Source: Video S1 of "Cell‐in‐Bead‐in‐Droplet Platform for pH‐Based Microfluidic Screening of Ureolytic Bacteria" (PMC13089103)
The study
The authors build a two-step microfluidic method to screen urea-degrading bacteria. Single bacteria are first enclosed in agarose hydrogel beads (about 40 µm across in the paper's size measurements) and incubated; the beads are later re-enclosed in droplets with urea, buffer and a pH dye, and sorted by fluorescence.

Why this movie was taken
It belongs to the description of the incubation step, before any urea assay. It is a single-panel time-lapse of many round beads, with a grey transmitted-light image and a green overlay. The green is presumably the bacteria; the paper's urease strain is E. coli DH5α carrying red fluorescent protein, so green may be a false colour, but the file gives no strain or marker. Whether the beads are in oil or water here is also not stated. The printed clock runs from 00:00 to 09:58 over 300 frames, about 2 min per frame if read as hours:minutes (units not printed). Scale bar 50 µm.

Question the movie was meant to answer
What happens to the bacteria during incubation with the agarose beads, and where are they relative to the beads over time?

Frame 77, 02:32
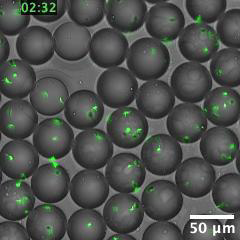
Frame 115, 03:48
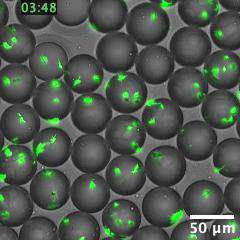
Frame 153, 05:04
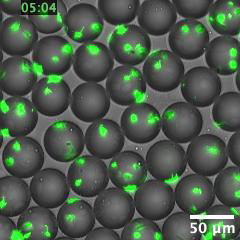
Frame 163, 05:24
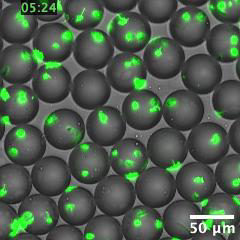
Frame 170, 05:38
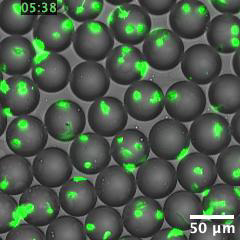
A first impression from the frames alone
Bacteria breach bead surfaces yet remain as cohesive masses through repeated rolling contacts. Margin colonies extend outside the bead outline from about 02:00 and become some of the largest masses. They meet neighbouring colonies, look merged, then separate with each bead keeping its mass and no visible trail of cells, for example at 03:06, 05:50, 06:54, 09:16 and 09:58. The agarose is therefore an incomplete container, but escape does not become dispersal. Roots in the gel, cell-cell adhesion, or a thin aqueous film held by surrounding oil could explain this; the movie does not separate them. If beads are later washed or transferred to droplets, these exposed masses are the likeliest source of cross-contamination.

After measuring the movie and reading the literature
Bacteria outgrow gel beads but stay put
Bacterial colonies near the surface of gel beads in oil grow out past the bead edge, yet when masses on neighbouring beads touch and separate no exchange was seen in 41 of 55 measured separations (14 unclear), and six empty beads beside them stayed empty; the paper already reports the outgrowth, and the oil is the simplest reason the cells do not spread.

What the film cannot answer comes first. All cells have one colour in one optical slice, so exchange of cells between touching colonies, and the reason they hold together, are untested. My automated test of whether outer masses turn with inner colonies was null.

What is seen is nevertheless clear. E. coli grow as microcolonies in agarose beads, and from roughly two hours some cross the bead outline. Green outside fitted outlines rises from none to about 11% of all green near frame 170 and 7% at the end. Crowded, poorly fitted beads make this approximate, but protrusions are plain by eye.

Masses on neighbouring beads repeatedly touch and part. I counted 55 colony-colony separations from 29 bead pairs. In 41, both beads kept their green area within 0.75-1.33; none met the strict transfer test, one bead gaining above that range as the other fell below it. The other 14 count against a simple reading. Areas were less stable than in windows without contact (86% against 98% per bead), and in one pair a small mass vanished while its neighbour grew from 578 to 637 pixels. Rolling out of the slice or a wrong bead assignment could do this; I could not separate these from exchange. Two hand-followed contacts balance at 99% and 110%.

Empty neighbours give a firmer test. Six empty-core beads had neighbouring green at their rim for 395 bead-frames; none of six gained a colony, and montages show only bulging neighbours. Gaps are nearly clean, though rare or fast cells would be missed.

The likely reason is simple. The supplement says GFP-expressing E. coli were in beads in droplets and that colonies reach the oil-water interface and colonise the droplet surface, with potential loss during de-emulsification. Growth takes place in surfactant-containing fluorinated oil, which offers no aqueous path between beads. Special adhesion need not be invoked, and anchorage, glue and interfacial trapping remain unseparated.

The main claim belongs to the authors, who cite this video for escape and local rupture and warn of contamination. Figures 1, 2, 4 and 5 do not show the contact behaviour. The papers opened cover agarose-bead colonies, E. coli in oil-surrounded droplets, and invasion of agarose, but not this test. What remains is a count of contacts and clean empty neighbours in one field: real, expected, and of modest interest. Two colours mixed before incubation would settle it.

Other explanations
(1) Cell-cell adhesion or matrix is the needed cause: 15-20%. For: persistent ragged masses. Against: not needed in oil. No mutant or marker; untested.
(2) Roots in gel as main contributor: about 30%. For: one co-rotation. Against: automated rotation test null, noisy.
(3) Masses wholly inside gel, seen outside by blur or overlap: about 5%. Against: masses fill gaps beyond fitted outlines. No stack, so not excluded for every mass.
(4) Rare free cells unseen: 15-20%. Units of about 2 px (2.3 um) and 2-min sampling.
(5) Some exchange at contact: 20-25%. For: 14 of 55 unstable, including 335/340. Against: 0 of 55 meet the strict transfer test, and 0 of 6 empty beads were colonised. Area changes below about 25-30% would pass this test.

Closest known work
Nearest: PMC13089103 (source; opened). Same movie and main finding: escape, interface growth, contamination risk. Left as new: counts of contact-separations and of empty neighbours that stay empty.
PMC10058504 (opened, passages): E. coli in agarose beads under mineral oil; internal ellipsoidal colonies; no escape or contact transfer in the passages read.
PMC9785555 (opened, passages): E. coli in liquid water-in-oil droplets, clusters and mainly dead cells at the interface; no gel or bead contact.
PMC4208374 (opened, passages): E. coli microcolonies invade agarose mechanically; pads, no oil.
PMC5736630 (search opening only, not opened): P. aeruginosa films at hexadecane-water interface.

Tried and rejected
Rotation test for anchorage: null and noisy, not used for either side (a check gave no output). Isolated green components as free cells (0-2.8 per frame): not used, since missed beads create them. Grey image under masses: compression blocks hide the interface. Area balance at 03:06: mass rotates and meets the crop edge. The 26 events with empty beads: excluded from area balance as assignment of a neighbour's bulge. Late growth plateau: not interpreted because beads enter and leave. My earlier statement that exchange over about 10% was excluded is withdrawn: it rested on two hand cases.

